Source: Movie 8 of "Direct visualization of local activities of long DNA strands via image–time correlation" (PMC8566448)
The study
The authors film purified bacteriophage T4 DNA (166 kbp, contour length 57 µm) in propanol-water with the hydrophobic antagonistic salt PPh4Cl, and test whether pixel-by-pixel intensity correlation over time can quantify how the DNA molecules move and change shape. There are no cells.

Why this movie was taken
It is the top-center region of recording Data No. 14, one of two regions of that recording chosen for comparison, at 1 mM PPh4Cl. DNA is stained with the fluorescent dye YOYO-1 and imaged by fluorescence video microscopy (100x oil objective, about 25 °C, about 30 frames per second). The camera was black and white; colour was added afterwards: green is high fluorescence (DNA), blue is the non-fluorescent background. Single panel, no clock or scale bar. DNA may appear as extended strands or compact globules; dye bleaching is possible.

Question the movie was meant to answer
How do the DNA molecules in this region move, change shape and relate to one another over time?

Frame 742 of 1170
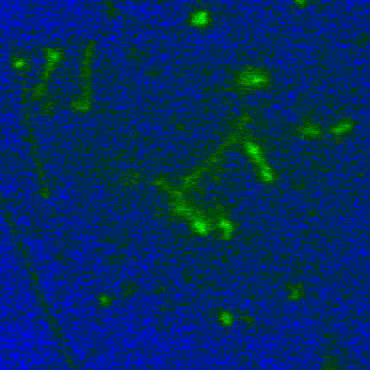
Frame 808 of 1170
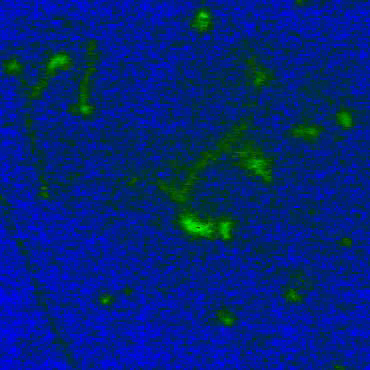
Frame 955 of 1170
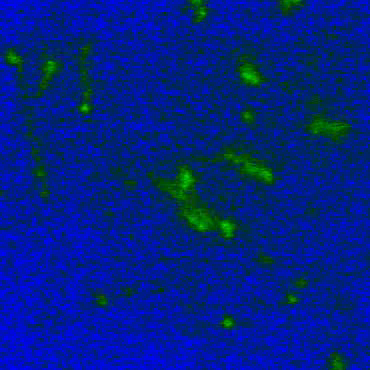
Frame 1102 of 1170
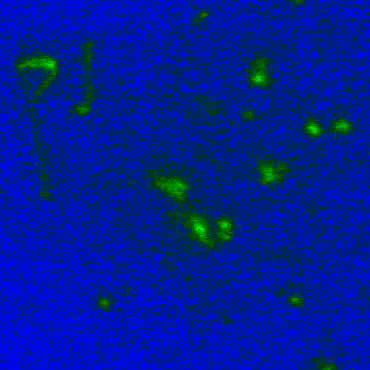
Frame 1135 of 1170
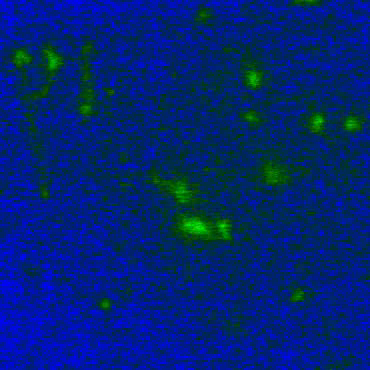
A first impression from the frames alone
Two distant stretched chains lose their upper ends almost together. Frames: at 834 the long arm spans from the corner to its upper hold and the lower-left strand is drawn out. At 867 the arm is a stub at the corner and only the lower part of the strand remains; by 901 the strand is a haze at the field edge. The two show no visible connection. An earlier pair, the central tail and the zigzag's middle segment (about frames 553-580), also failed within about half a second of each other. Inference: independent photocleavage would scatter failures randomly, whereas clustering could mean a shared trigger such as brief flow, a stage disturbance or an unseen DNA link. With so few events, coincidence remains possible.

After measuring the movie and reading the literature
Two stretched DNA strands snap nearly together
Two dye-stained DNA strands parted about 40 µm away from each other within roughly a tenth of a second, a timing that is suggestive but still within what chance allows, with no shared trigger detected.

The pairing is real, and tighter than first described, but there is one such pair: two of about six lasting failures in a single recording. The arm reaches its upper hold in frame 857 and is about half as long in 859; the lower-left strand is full in 857, faint at the top in 859 and recoiling by 861. They are at most about 0.13 s apart, or up to 0.3 s if the arm's dimming from 850 marks its break. Movie 9 proved to be a frame-locked crop of the same recording; it shows the whole 38 µm strand and confirms the event, without replicating it. A spot stays at each upper hold and the rest springs to the surviving anchor. The holds are 41 µm apart.

What could not be settled comes first. There is no dose series and no uncropped recording. My flow measure was weak: in Movie 3, where strands visibly swing together, it barely stood out. It cannot exclude a mild current. In Movie 8 it reached its 97th percentile about half a second before the break, and the upper arm was bowed about three standard deviations at 853. These speak for a disturbance, weakly: 12.5% of windows were as large, and the earlier pair showed nothing.

A lasting stage jolt is unlikely. Registration recovers an injected one-pixel shift, and the excursion at 853-855 is confined to one set of spots and absent from an independent set and from Movie 9. Sideways bowing of the two strands is uncorrelated, which argues against a hidden thread. Brightness does not jump.

Chance is adequate. Six failures give a pair this close in 10% of constant-rate histories and 13% with a rising rate. Requiring the second pair as well gives 1.7-5%, rising to 6-21% for eight to ten failures. Those numbers mildly favour clustering, but the criteria were chosen after seeing the events and the list is manual.

Strands part in four of four independent recordings opened; a second close pair was not identified, though they were viewed sparsely. Photo-breakage of YOYO-1-stained T4 DNA is documented (PMC5561226), and this sample was lit by a 365 nm mercury lamp; that light broke these strands is inferred. The paper already reports the lower-left strand 'becoming disconnected' (Fig. 16). Figs 2, 14, 15 and 17 do not report the arm's break. What remains new is a coincidence, not a demonstrated effect.

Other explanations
(1) Brief flow, about 9%. Against: before the break the lower-left, left and zigzag strands bow within their usual spread, and arm and lower-left bowing are uncorrelated over frames 601-855 (|r|<=0.15). For: the upper arm bows -8.5 px at 853 (about 3 SD; earlier maximum 9.0), and a mean-drift measure over about 11 bright features reaches 3.0 px in the window, its 97th percentile, though 12.5% of equal windows reach it. That peak is at file frame 839, and compares images up to about 0.4 s later, so it precedes the break; the earlier pair shows none (75th percentile). Sensitivity: the visible swing of strands in Movie 3 scored only 98.5th percentile, with 15.6% of windows as large, so this measure cannot exclude a weak flow.
(2) Stage jolt, about 4%. Registration recovers an injected 1 px shift. An excursion of +1.15 px in x at 853-855 (96th percentile) comes from one spot set (+2.3 px, 98th percentile, 10% of windows); the other set and the Movie 9 spots show 0.0-0.3 px, so not rigid. Sub-frame jolts not excluded.
(3) Light surge, about 3%: no brightness jump, but camera gain may mask one.
(4) Unseen DNA link, about 3%: uncorrelated bowing argues against; a dark thread is not excluded.
(5) Display or focus artefact, about 3%: ends travel and brighten in two separately exported files.

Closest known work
PMC5561226 (opened; shares author Yue Ma): nearest. Real-time breakage of single YOYO-1-stained T4 DNA molecules under microscope illumination, two-step kinetics. Same: DNA, dye, break while watched. Differs: DNA in solution with 2-mercaptoethanol, no tethered stretched strands, and in the passages read no test of timing between molecules. PMC8566448 (opened): reports the lower-left disconnection. PMC6868158 (abstract only): intercalating dyes often cause photo-induced DNA breakage. Five searches returned nothing on coincident breaks. What is left as new is only one near-coincident pair, which is not shown to exceed chance.

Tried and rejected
Automatic step-down search over the combined field fired on drifting coils and its output was cut off; not used for counting, so the list of about 6 failures is manual. Single-spot centroids were too noisy (1-2 px). Common-drift measure was weak: its positive case in Movie 3 did not stand out clearly, so its result is not used as evidence of no flow. Arm tip fit failed at 851/853. Even-numbered file frames were not available.

